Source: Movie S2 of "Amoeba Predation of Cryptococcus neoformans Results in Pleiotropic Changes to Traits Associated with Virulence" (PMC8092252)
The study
The authors keep three strains of the yeast-forming fungus Cryptococcus neoformans with the predatory amoeba Acanthamoeba castellanii on agar for weeks, pick surviving colonies, and compare these isolates with their parental strains in form, genome and behaviour with host cells.

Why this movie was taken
It is the control for a matching movie of an amoeba-passaged isolate. It shows macrophages containing Ftc555-1, the parental environmental strain (from a mopane tree in Botswana), which has not been passaged through amoebae. The paper's other macrophage assays use mouse bone marrow-derived macrophages at 37°C and 9.5% CO2; the conditions for this movie are not given separately. Single greyscale panel of transmitted light (it looks like phase contrast, but this is not stated), with no fluorescent marker described. 180 frames; the frame interval and total duration are not stated and no clock is printed. Red scale bar 50 µm.

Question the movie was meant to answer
What happens over time to yeast cells of the parental strain, including their size, and to the macrophages containing them?

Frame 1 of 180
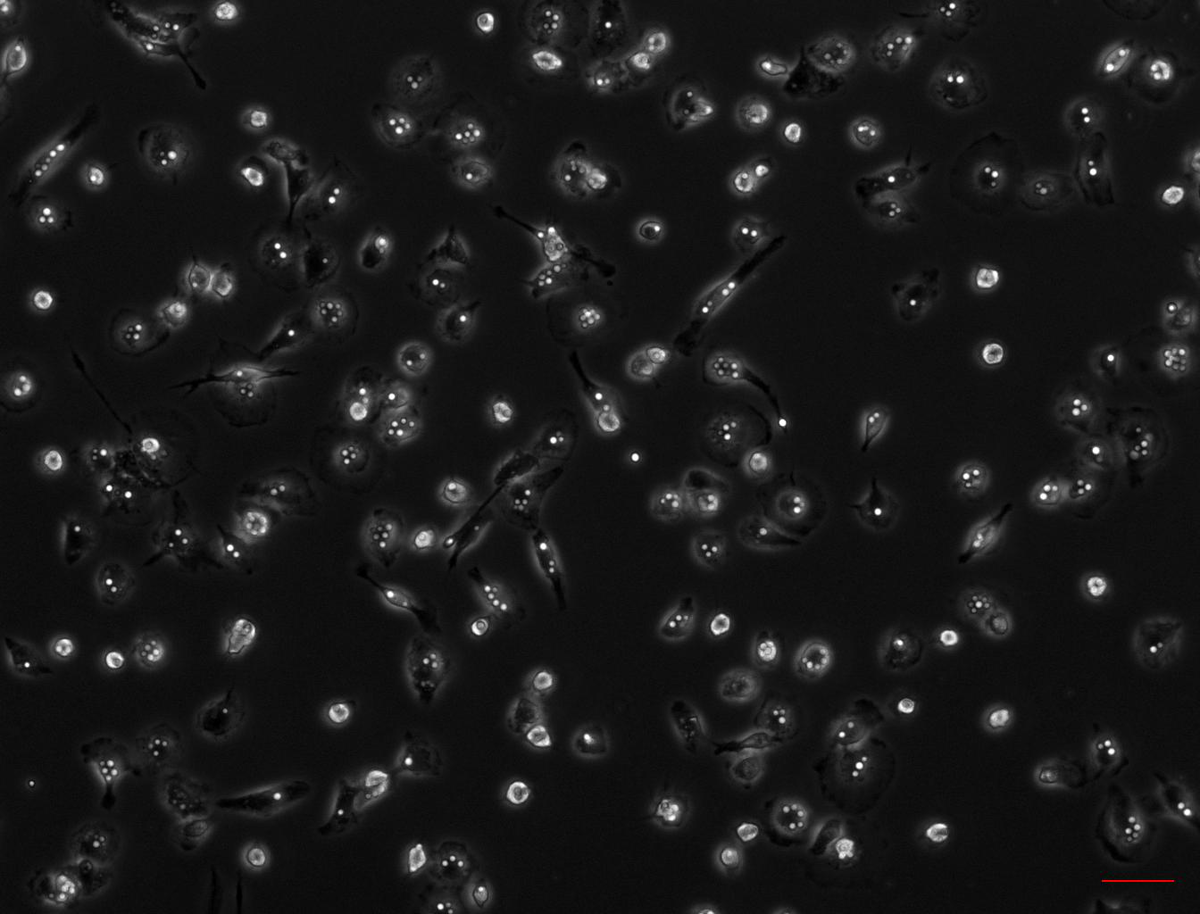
Macrophages here have already engulfed the parental strain Ftc555-1, and the movie will follow what each does to the other. Most macrophages hold one to about seven round, refractile bodies roughly 3–5 µm across by the scale bar, within the range of ordinary small *Cryptococcus* yeast. Almost none lie free between cells, so uptake was largely complete before filming, probably with unbound yeast washed away. Some dimmer bodies may be yeast out of focus or host structures, since nothing is labelled.

The hosts are alive in several forms: thin, widely spread cells, spindles with long processes, and compact rounded cells. The bright round ones may be loosely attached, stressed or dying; one frame cannot separate these.

From other work, macrophages enclose cryptococci in phagosomes that acidify and deliver oxidants and hydrolases. The yeast resists with its polysaccharide capsule, melanin and phagosome damage, and can bud inside the host, lyse it, or leave it alive by non-lytic expulsion (PMC2920849). Some strains also enlarge inside macrophages (PMC4363446), and giant cells are hard to engulf.

The test is whether unpassaged yeast stay small, bud, enlarge or escape, and whether their hosts survive. At this starting point yeast are small and fairly uniform, and I see no obvious budding or giant cells.

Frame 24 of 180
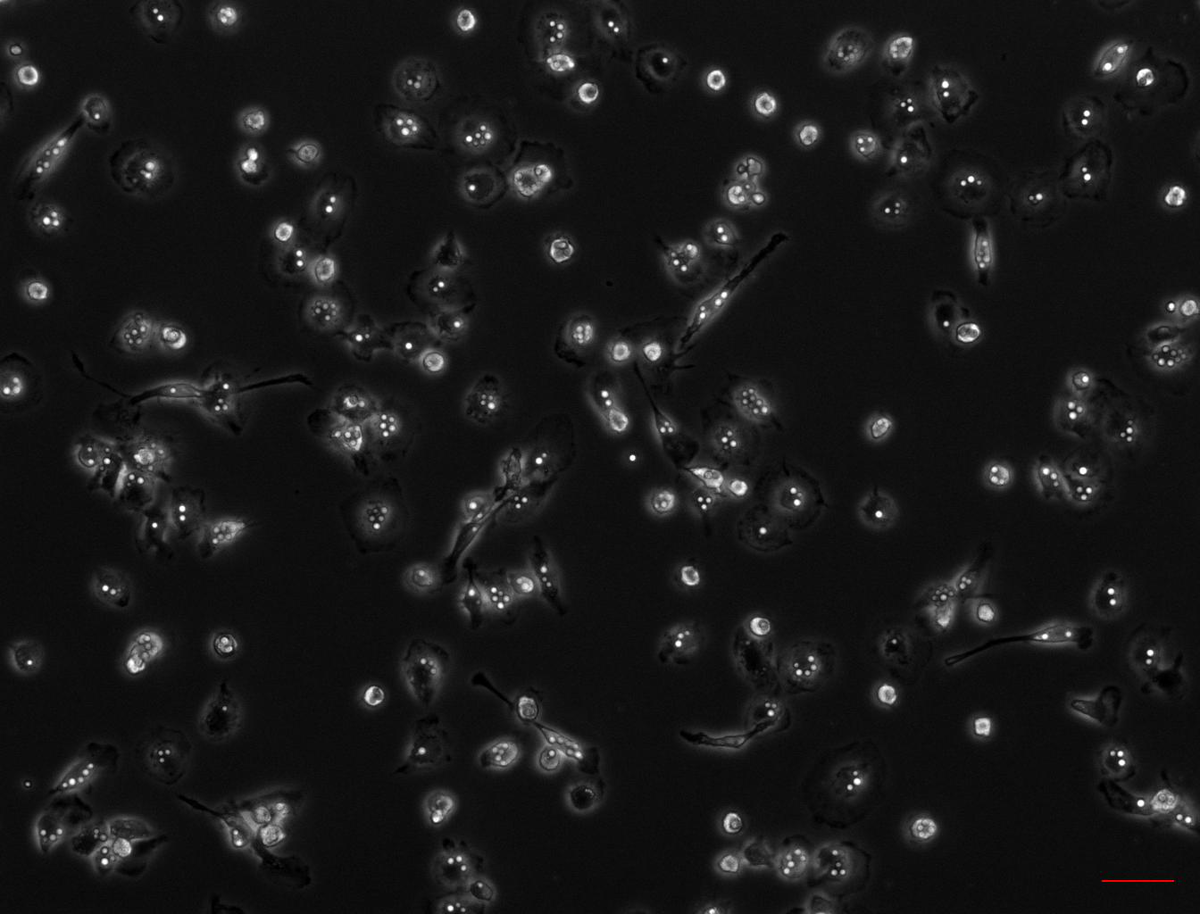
The macrophages are crawling and reshaping with yeast inside, so infection has not stopped their actin-driven motility. One host shows this most clearly: a yeast sits at the tip of its long process, about 50 µm from the cell body, and by frame 10 it has been drawn in to join roughly seven others as the process shortens. The host may be retrieving a yeast caught in its own trailing process, or taking in one it had bound at a distance.

Spindle and spread cells shift, join and leave clusters, and their yeast travel with them, as expected of cargo held in phagosomes. One compact host flattens into a broad skirt while its four or five yeast stay grouped near the cell centre. Some bright round macrophages are alive: one becomes pointed around frames 15–18, then rounds up again, so rounding alone does not mean death. A few others look lobed or vacuolated, which could be blebbing, swollen compartments or overlapping cells.

The yeast in hosts I can follow keep roughly their number and their size of about 4 µm, and one free yeast stays single. I see no clear budding, enlargement, expulsion or host lysis. The fungus is probably slow-growing or restrained, but without a frame interval the period may simply be short relative to its budding cycle.

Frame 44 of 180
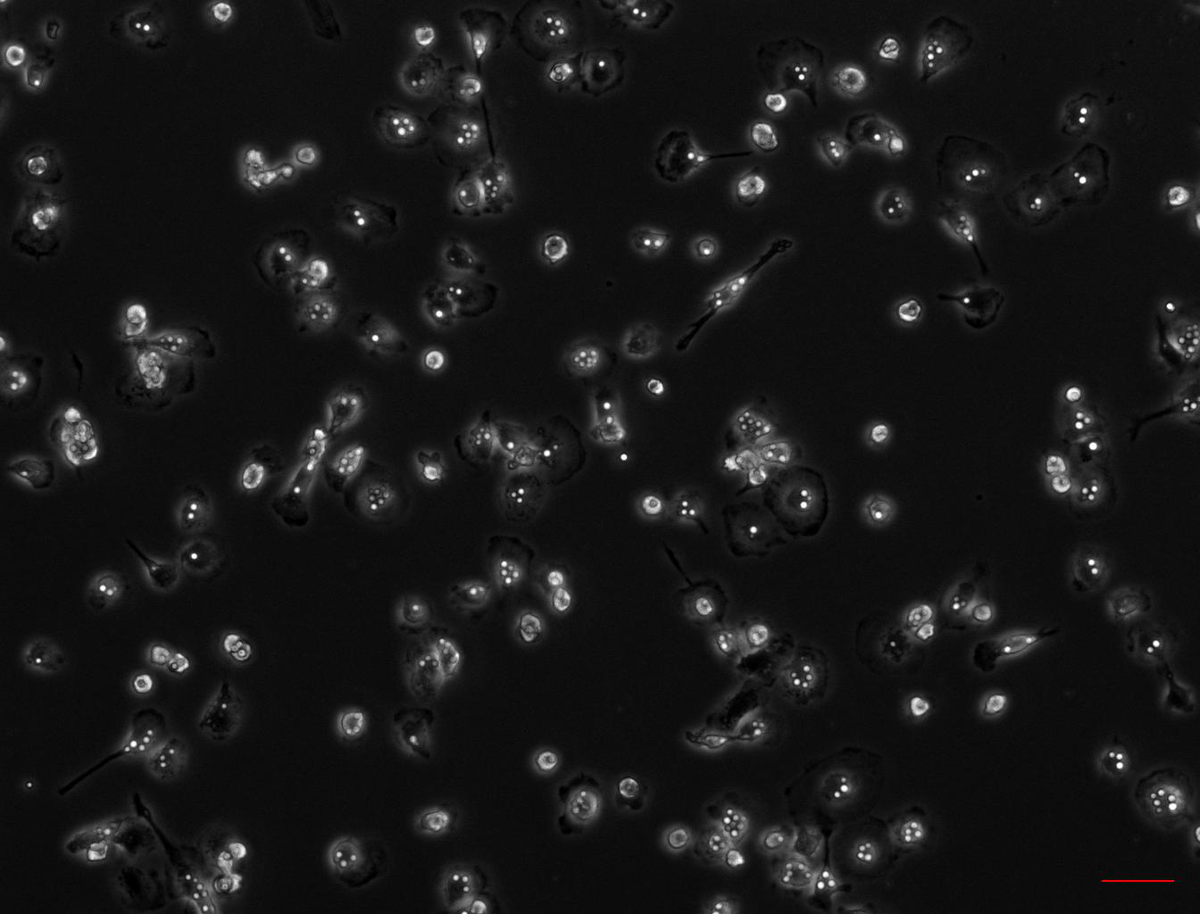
A macrophage meets the one free yeast and fails to keep it, so contact alone does not guarantee uptake of the parental strain. A thin, spread cell sweeps over the yeast from frame 28, shifts it a few micrometres, and crawls on by about frame 34, leaving it free and single close to where it started. The yeast was probably overrun without firm binding; a capsule or lack of opsonin could explain that, though neither is reported here.

Elsewhere the hosts keep remodelling their actin cytoskeleton while carrying yeast. One spindle-shaped macrophage draws out a long, thin tail as its yeast line up along the narrow body, probably because the cell squeezes its phagosomes into single file. Other hosts gather into or leave clusters, and a tight bright group resolves into a separate round cell beside a lobed pair. A nearby round macrophage becomes two-lobed, rounds up, then turns two-lobed again. That reversal fits blebbing contraction or two loosely attached cells better than completed division.

The yeast remain near their starting size, and a flattened host keeps its rosette of about five or six. I see no clear budding, escape or lysis, which is consistent with restrained growth, though overlapping clusters could hide isolated events.

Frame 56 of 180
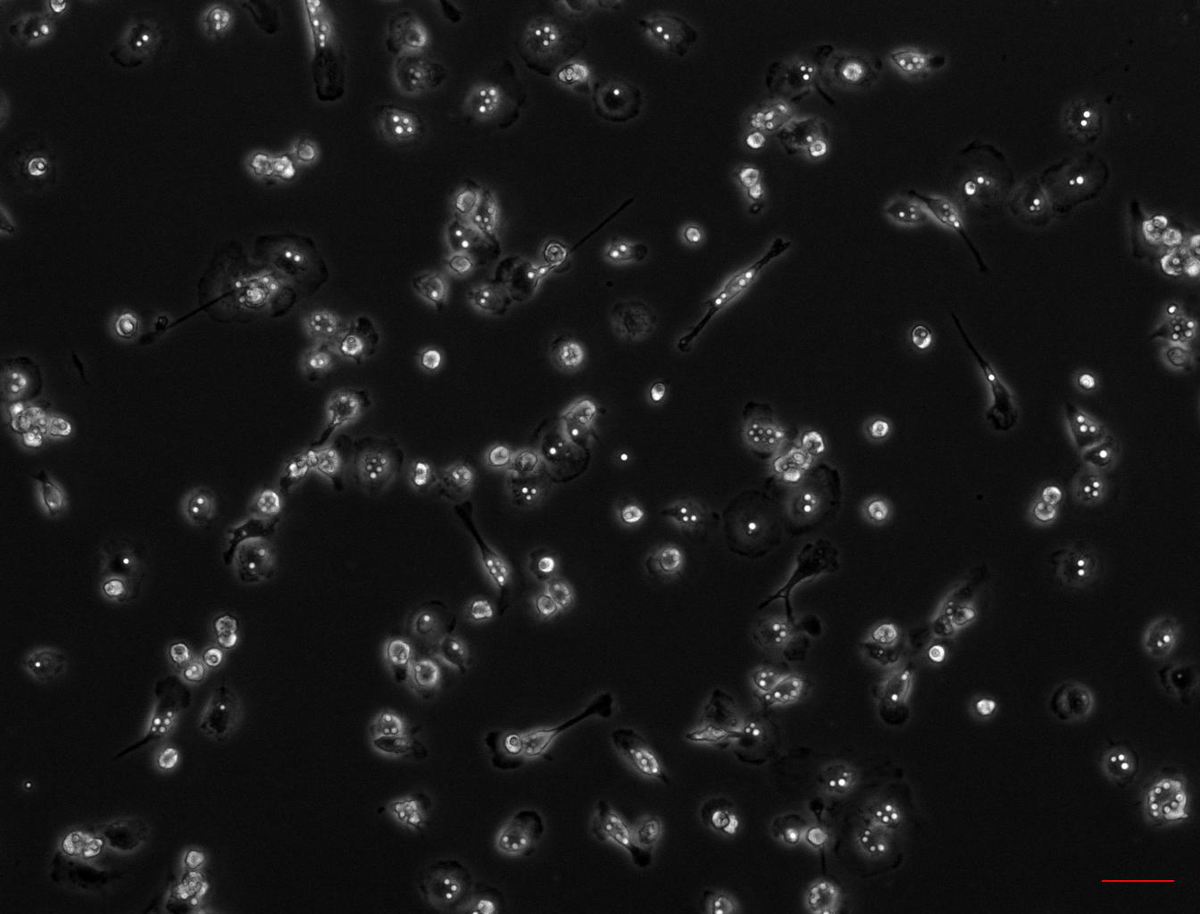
The infected macrophages still polarise and migrate, so their cytoskeletal and adhesion machinery keeps working with the parental yeast inside. In one cluster, a bright round cell parts from its spread neighbours, and a thin, beaded tether lengthens as a yeast-bearing macrophage draws away; its bead stays nearly in place. This is probably a trailing process whose rear adhesions release late. Elsewhere, a compact host stretches into a spindle with a long tail, and a chain of touching cells rearranges.

A pair of bright round cells separates into single bodies, which shows that some two-lobed shapes are simply attached cells. One many-yeast host near the edge contracts from a flat skirt into a bright, crowded body. Stress, vacuolation or extra yeast could explain that, and I cannot count its yeast reliably.

The yeast in clearer hosts stay about 4 µm across, a flat host keeps its rosette of about five, and the free yeast remains single. I see no definite budding, enlargement, expulsion or lysis, so fungal growth still lags well behind host movement.

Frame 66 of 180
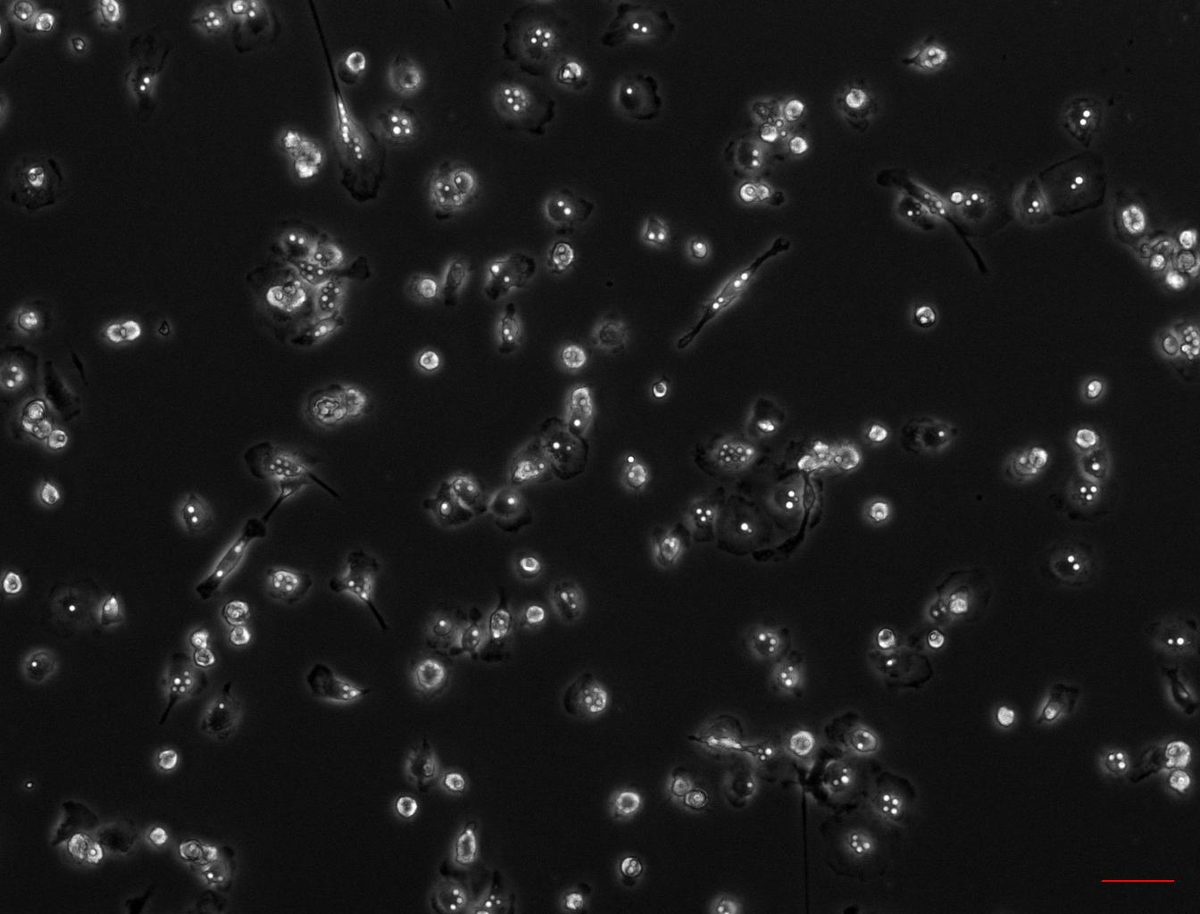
A second macrophage has now reached the free yeast, so a fungal cell missed by the first round of uptake can still be found. The yeast holds its place until frame 65, as a bright rounded macrophage already carrying yeast moves up to it, and has shifted slightly with the contact by frame 66. This could be the start of phagocytosis or another passing collision, since the yeast still lies outside the cell's edge.

Other hosts let go of their processes. The beaded tether disappears between frames 59 and 60, and its small bead stays behind on the substrate, probably a fragment of the cell's tail torn off by strong rear adhesion. One spindle with about six yeast keeps a long process against an infected neighbour while a bright round cell settles on its body. It then pulls the process in over about three frames (62–65) as a broad front spreads at its other end. That exchange of rear for front suggests actomyosin contraction once an adhesion gives way. A second host keeps its long tail, then shortens it and joins a cluster. A thin macrophage with no obvious yeast crawls into a spread group and curves around it.

The yeast in traceable hosts stay about 4 µm across, and I see no definite budding, expulsion or lysis. Clustering makes yeast counts unreliable there.

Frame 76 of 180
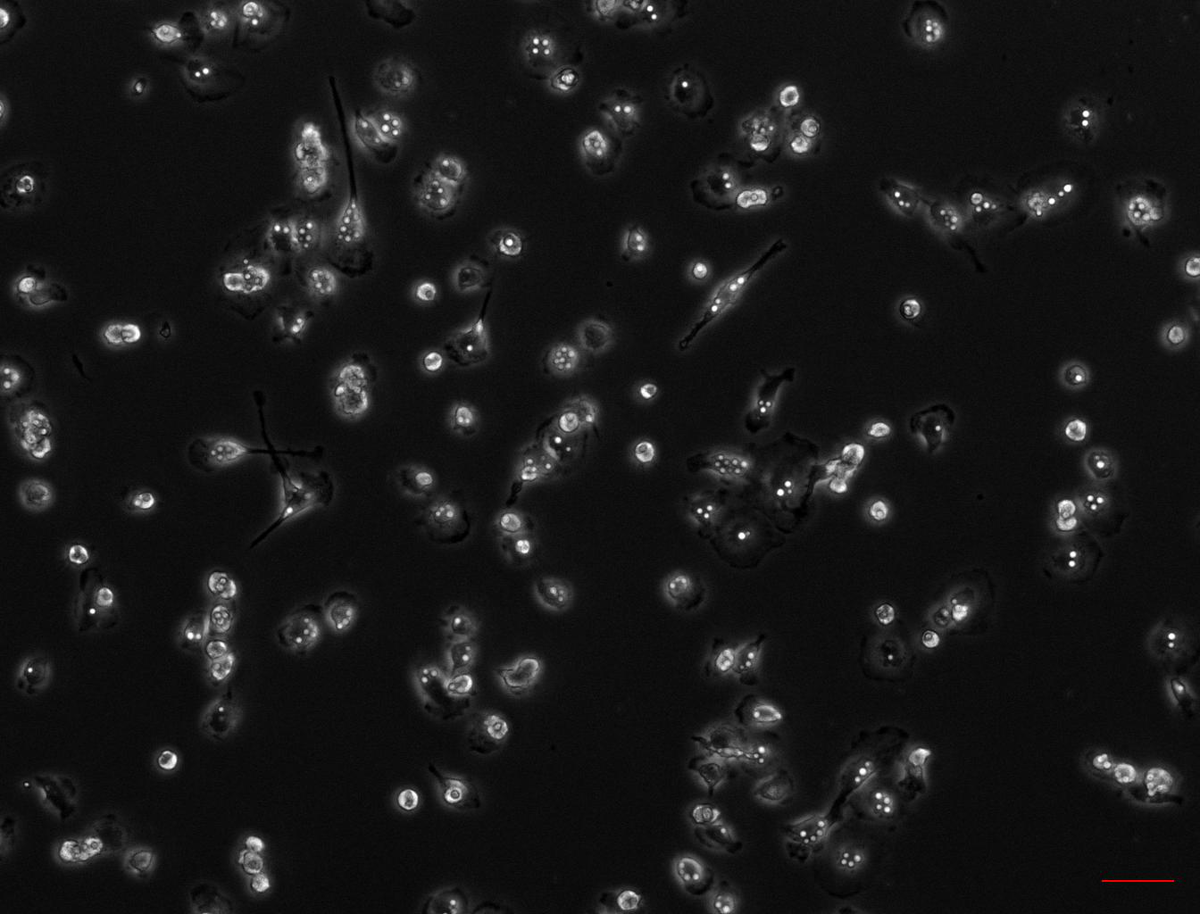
The free yeast is taken up. It clings to the edge of the bright macrophage and is carried about with it from frame 66 to frame 73, still bright and outside the cell outline. By frames 74–75 it is gone from the surface and the cell shows a round body within. Uptake after a spell of surface binding is the best reading, since no free yeast reappears nearby.

The infected macrophages are also migrating with a clear front and rear. One with a very long tail advances about a cell length or more beside a cluster, its yeast packed behind the broad leading lamella. A spindle-shaped host carrying two yeast crawls steadily up to an infected neighbour. Between them a thin macrophage with no obvious yeast lays one slender process across the neighbour's tail. The three stay separate, so this is contact rather than fusion. Retraction is quicker than extension: a very long, thin process in a lower cluster vanishes within about two frames, while another host swings its tail around before withdrawing it.

The lone spindle barely moves and keeps its file of yeast. Yeast I can follow stay about 4 µm across, with no definite budding, escape or host lysis, so the parental fungus still neither enlarges nor immobilises most hosts.

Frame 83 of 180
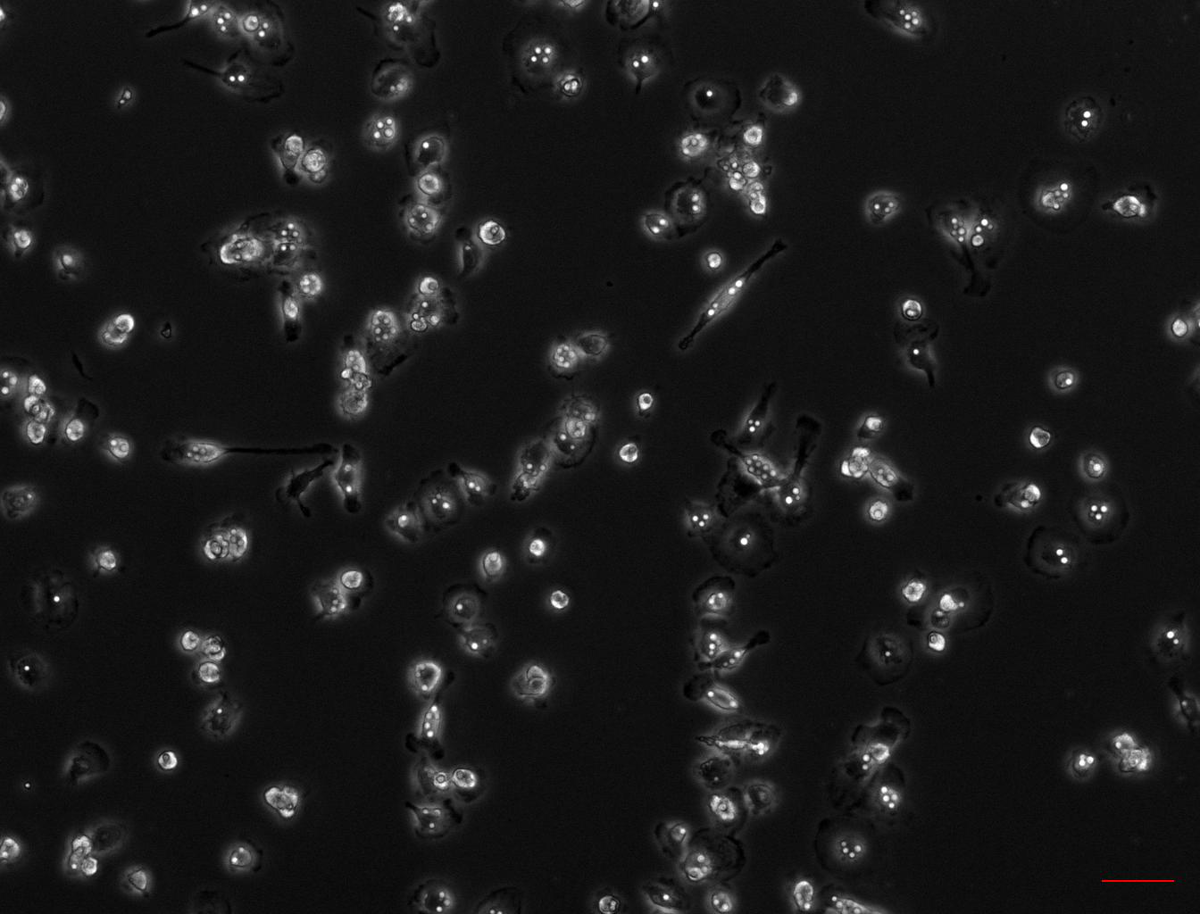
The macrophages keep switching between polarised, spread and rounded states with yeast inside, so adhesion and actomyosin contraction still work. The two-yeast spindle shows the whole cycle: it loses its tail and rounds up between frames 76 and 77, draws off the thin cell it had reached, then lengthens again by frame 83 with both yeast visible. The thin cell keeps its crossing process for several frames, then withdraws it rapidly into a compact body. Their horizontal neighbour does the opposite: its yeast-filled body creeps away while the tail tip stays put, stretching the tail, probably because rear adhesions have not released.

The long-tailed host in the upper cluster retracts its tail and apparently advances toward other infected cells. To the right, a chain of hosts breaks up and one flattens into a broad skirt, while another macrophage crawls up to a round cell.

Yeast in traceable hosts, including the nearly stationary lone spindle with four, stay about 4 µm across. I see no definite budding, expulsion or lysis.

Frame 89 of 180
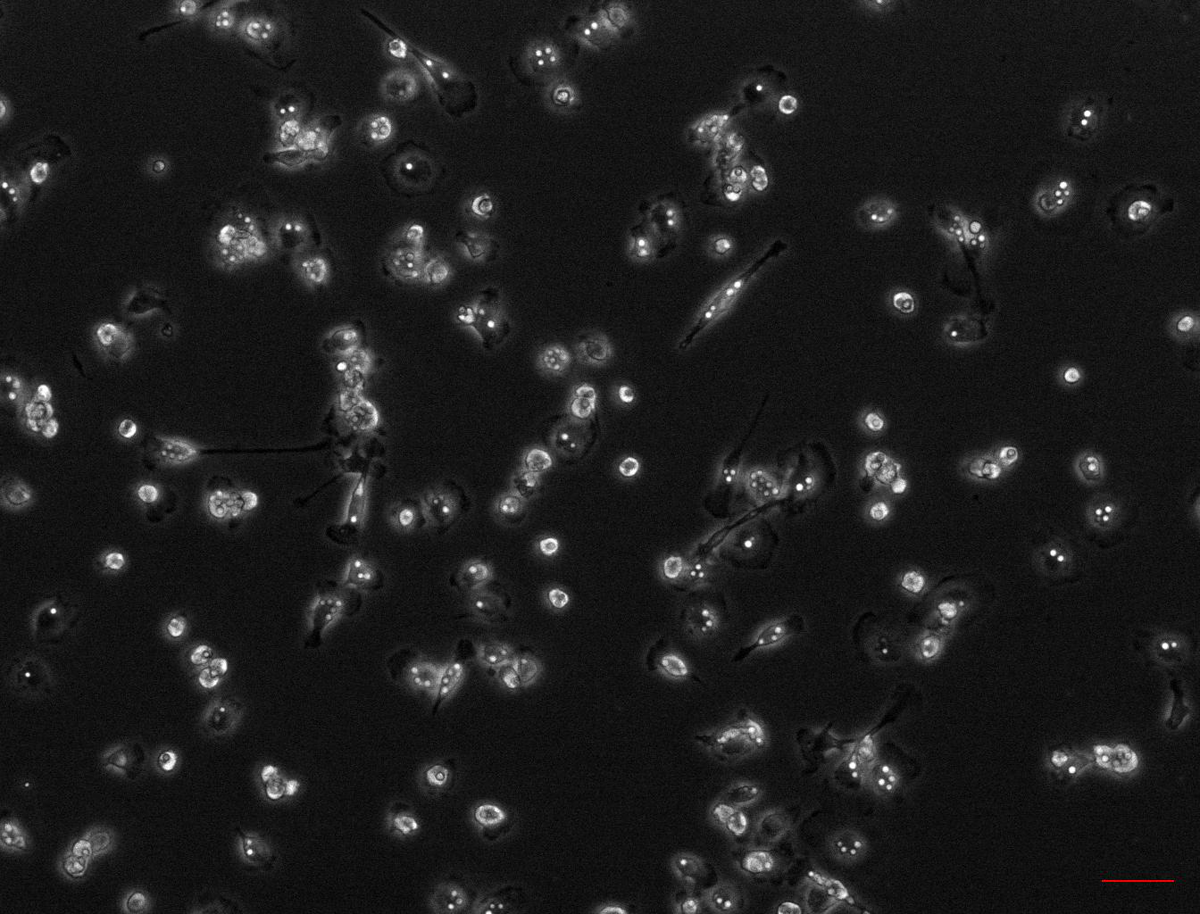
The infected macrophages keep pulling against their own adhesions. The yeast-filled body of the horizontal host creeps forward by about 15 µm, half its own length, while its tail tip stays nearly fixed, so the tail thins and lengthens. Delayed rear release is plain; whether it also limits the body's speed is not yet clear.

Nearby, a small host leaves the upper cluster, rounds up and travels to the top of a column of infected cells. The column's lower end spreads until it meets the tail tip and the upright spindle. These contacts may reflect attraction or just chance meetings among motile cells. At the right, a compact bright host flattens into a broad skirt, another sign that rounding is reversible. In the central cluster, one thick process broadens as a long, thin one forms across its neighbours.

The lone spindle and flat hosts keep their small yeast groups at about 4 µm. I see no definite budding, enlargement, expulsion or lysis, though crowded clusters could hide such events.

